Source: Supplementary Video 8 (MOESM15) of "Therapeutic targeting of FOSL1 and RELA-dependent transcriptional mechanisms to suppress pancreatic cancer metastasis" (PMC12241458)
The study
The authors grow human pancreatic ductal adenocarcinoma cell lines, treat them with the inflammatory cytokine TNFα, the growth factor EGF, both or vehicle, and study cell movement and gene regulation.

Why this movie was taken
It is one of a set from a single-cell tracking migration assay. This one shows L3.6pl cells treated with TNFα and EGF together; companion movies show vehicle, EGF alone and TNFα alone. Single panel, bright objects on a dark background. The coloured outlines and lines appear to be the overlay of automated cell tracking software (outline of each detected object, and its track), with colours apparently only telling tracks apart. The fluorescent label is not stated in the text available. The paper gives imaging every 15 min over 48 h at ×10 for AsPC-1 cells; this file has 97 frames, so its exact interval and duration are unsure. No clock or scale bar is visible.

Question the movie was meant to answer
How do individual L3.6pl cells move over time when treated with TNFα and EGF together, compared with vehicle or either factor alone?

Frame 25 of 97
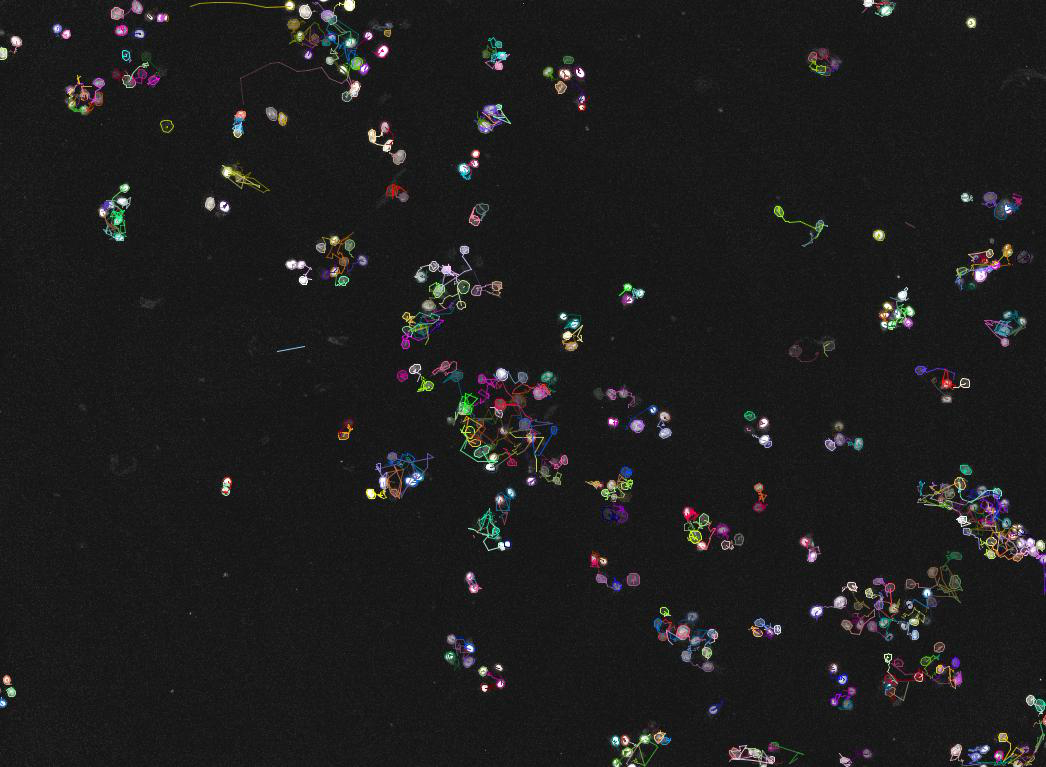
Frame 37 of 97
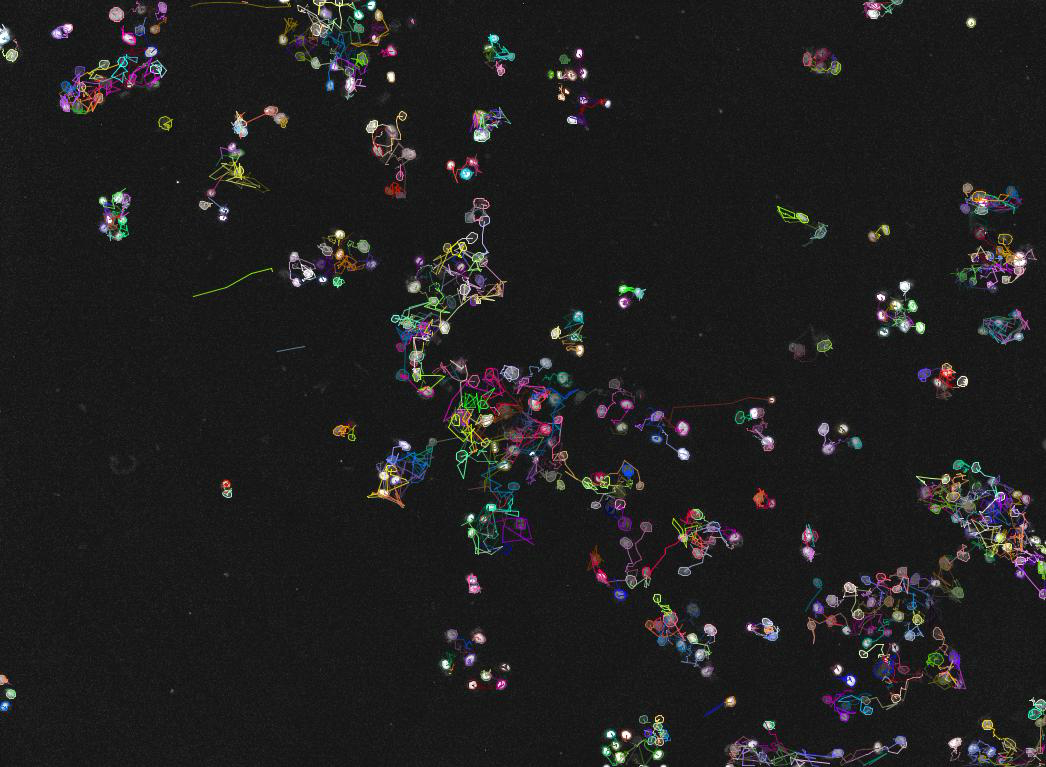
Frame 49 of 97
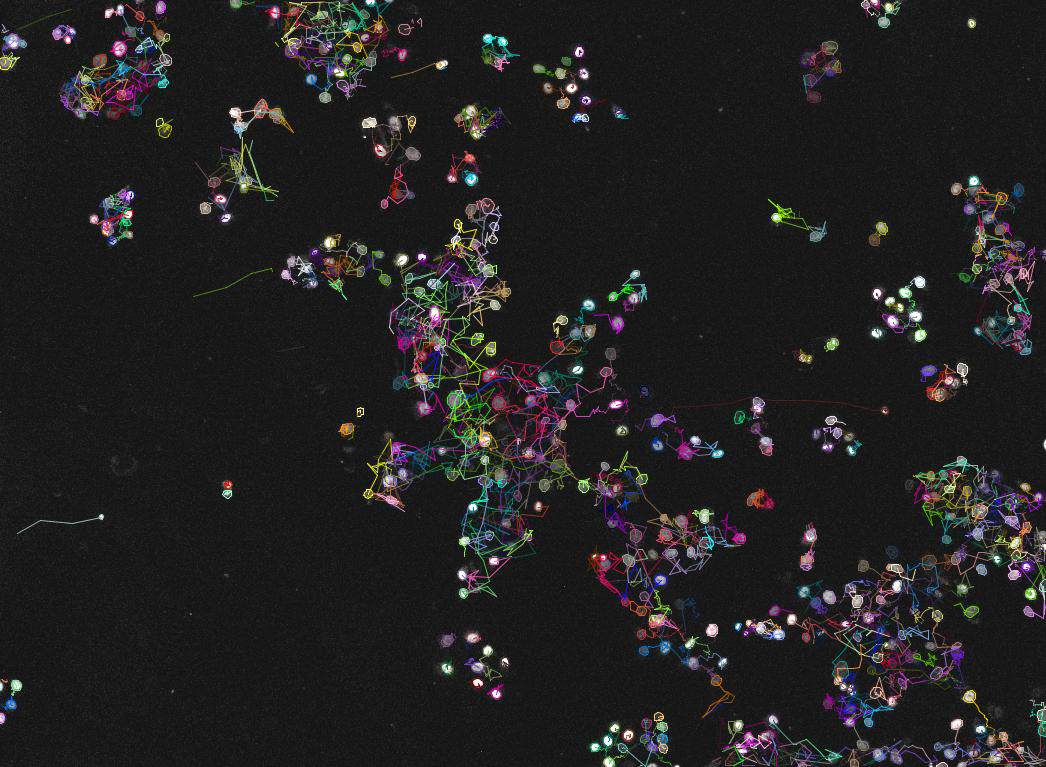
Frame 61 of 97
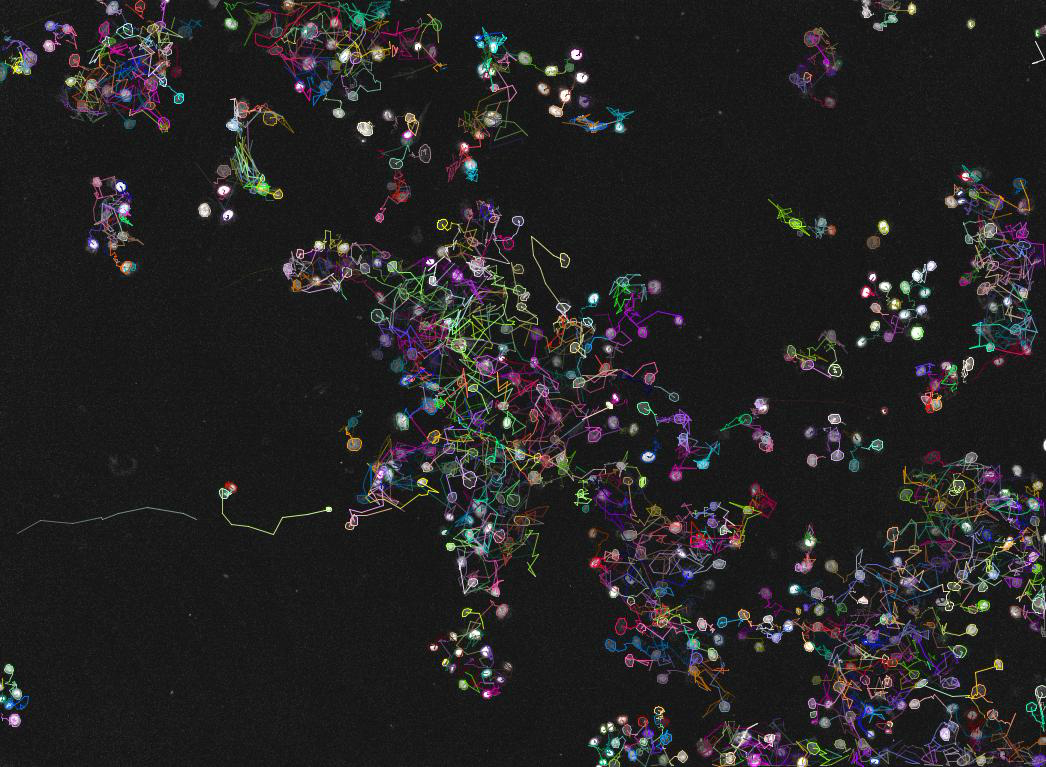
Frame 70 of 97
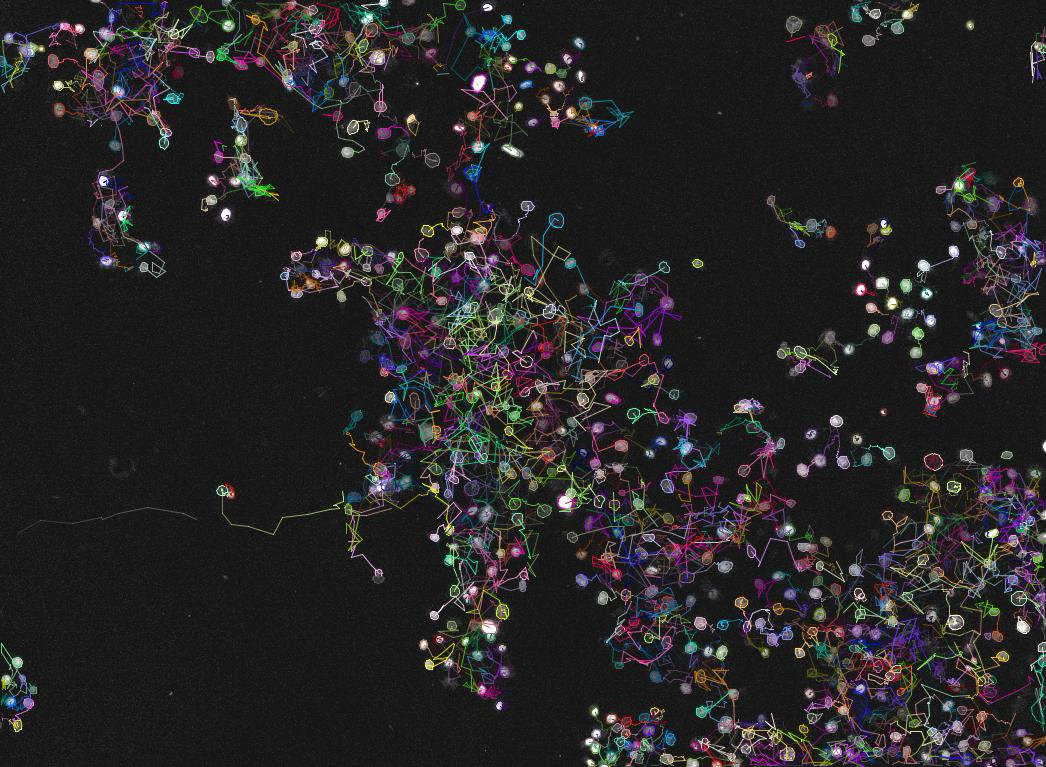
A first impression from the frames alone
Wider cell spacing and larger steps may be separable responses to the two factors. Seen and measured in the earlier notes: nearest nuclei move farther apart here although their number rises several-fold, whereas vehicle colonies tighten. The loosest spacing occurs with TNFα alone, and the largest steps with both factors. Inference: TNFα may mainly weaken or remodel contacts while EGF supplies motile drive, so the combined state would be two modules acting together rather than one stronger EGF response. There is one field per condition, with different starting density.

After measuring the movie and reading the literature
TNFα loosens cancer-cell colonies; EGF effect is unclear
In all three TNFα-containing movies opened, neighbouring pancreatic cancer cell nuclei ended roughly a third or more farther apart, while in one EGF-only movie (L3.6pl) cells sped up for a time without clearly loosening; in a second cell line EGF also widened spacing, and TNFα itself speeds cells up, so a clean split into one loosening and one driving factor is not shown.

First, what failed or could not be run. No replicate fields, AsPC-1 vehicle or combined movie, junction label or inhibitor test was available within the limit. The larger step with both factors does not hold when cells are matched for local neighbour number: the combined movie leads in only 3 of 7 bins, and TNFα alone is faster in the two most crowded. Vehicle nearest neighbours do not clearly tighten, and TNFα alone is not the loosest: at equal density the combination is slightly looser in 6 of 6 bins.

What holds is spacing. Nuclei were detected under the track overlay with a classifier tested on synthetic scenes, whose spacing error did not grow with track load. In L3.6pl all conditions start near 14-15 px. Vehicle ends at 14.3 and EGF at 15.1; TNFα ends at 19.9 and both at 19.1, roughly 23-25 against 31-32 µm. The two TNFα-containing movies are looser in 6 of 6 neighbour-number bins and 4 of 4 brightness bins. With AsPC-1 TNFα (15.3 to 21.1), widening is seen in 3 of 3 TNFα-containing movies. Third-neighbour distance is less tidy: under TNFα it falls, then partly recovers.

EGF is less clear. In L3.6pl its steps rise from 2.3 to 4.1 px and fade to 2.7 as the field fills, with little or no loosening. At frames 24-48 EGF and TNFα cells step alike, yet TNFα colonies are wider. In AsPC-1, however, EGF also widens spacing, by 2.8 to 5.1 px depending on detector cut-off, against 5.8 to 7.9 for TNFα. EGF speed without loosening is thus seen in 1 of 2 EGF-alone movies.

The mechanistic split is half supported at best. TNFα raises speed itself, late more than EGF in both lines, as the paper's Fig. 2F shows, and MEK or NF-κB inhibition each cuts combined speed in Fig. 2G. There is no movie of TNFα loosening without speed. Unmatched steps are largest with both (6.0 px against 4.5 and 3.7) and the paper's medians agree, but missed detections could inflate this.

Cause is untested. Nuclei could separate because cells flatten with contacts intact.

The paper reports speed and tracks; no spacing measure was found in Fig. 2, S2 or the text read. The nearest opened study scored motility and neighbour distance separately in MCF10A under ligand combinations, with EGF raising motility but not spacing (PMC12496203). The remainder is a new example, TNFα-linked colony loosening in pancreatic cancer cells. Density-matched replicate wells with a junction label would decide it.

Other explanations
1. One graded motility response, with spacing following accumulated speed. For: TNFα raises both; AsPC-1 EGF raises both; L3.6pl EGF speed is lower and fades. Against: L3.6pl EGF and TNFα step alike at frames 24-48 yet differ in spacing (one field each). About 30%.
2. Cells spread or flatten with contacts intact. For: spacing alone cannot tell; AsPC-1 TNFα nuclear half-width 4.11 -> 4.72 px. Against: L3.6pl nuclei similar across conditions late (4.9-5.1 px); isolated cells in AsPC-1 TNFα 27 -> 15 -> 35-39%, while AsPC-1 EGF falls 24 -> 12-14%. About 35% as a contributor, overlapping the best explanation.
3. Lower density or growth under TNFα. For: 97 -> 342 nuclei vs 91 -> 435 vehicle. Against: spacing gap persists in 6 of 6 neighbour-number bins, and the densest field (both) is loose. About 7% for spacing.
4. Density, detection or linking artefact in the step ranking of both over single factors. For: fails density matching in 4 of 7 bins; a 25% dropout in single-factor movies nearly closes the gap. Against: the paper's TrackMate medians rank the same way (Fig. 2F), though from possibly the same kind of density difference. About 30% for the steps, 5% for spacing.
5. Field-to-field or clonal variation. Within-field bootstrap cannot test it; 3 of 3 TNFα movies agree. About 10% for TNFα spacing, about 35% for EGF's absence of loosening.

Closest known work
PMC12496203 (opened, passages; iScience 2025), nearest: MCF10A with EGF, OSM, TGFβ and combinations, scored separately for motility and nearest-neighbour distance. Same: EGF raises motility without significantly changing neighbour distance, another ligand changes neighbour distance, and EGF+OSM, EGF+TGFβ and the triple raise motility above their single ligands. Differs: no TNFα, normal mammary cells, and OSM tightens rather than loosens. What is left as new: TNFα widening nuclear spacing in pancreatic cancer colonies, in 3 of 3 movies, beside one L3.6pl EGF movie without clear widening.
PMC12241458 (opened, source): same movies; speed, not spacing.
Not opened, abstract openings only: PMC7140442 (EGF remodels IAR-20 cell contacts), PMC9546880 (MCF10A ligand resource), PMC5623908 and PMC7968633 (TNFα and breast-cell migration or pancreatic-cell invasion).
Seven searches of the openly licensed set found no TNFα-versus-EGF spacing measure in pancreatic cancer colonies.

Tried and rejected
Three hand-made detectors took track vertices for nuclei or split nuclei; replaced by the synthetic-trained classifier after one failed run. Rejected claims: vehicle nearest neighbours tighten; TNFα alone is loosest; combined steps lead at every matched density (3 of 7 bins); a double dissociation (TNFα raises speed too). An early combined step rise (median 1.41 -> 2.0 px, frames 4-16) is one step of the pixel grid and the mean differs little from vehicle (2.60 vs 2.39, frames 1-12), so it is not used. Nuclear enlargement checked: little in L3.6pl, slight in AsPC-1 TNFα.

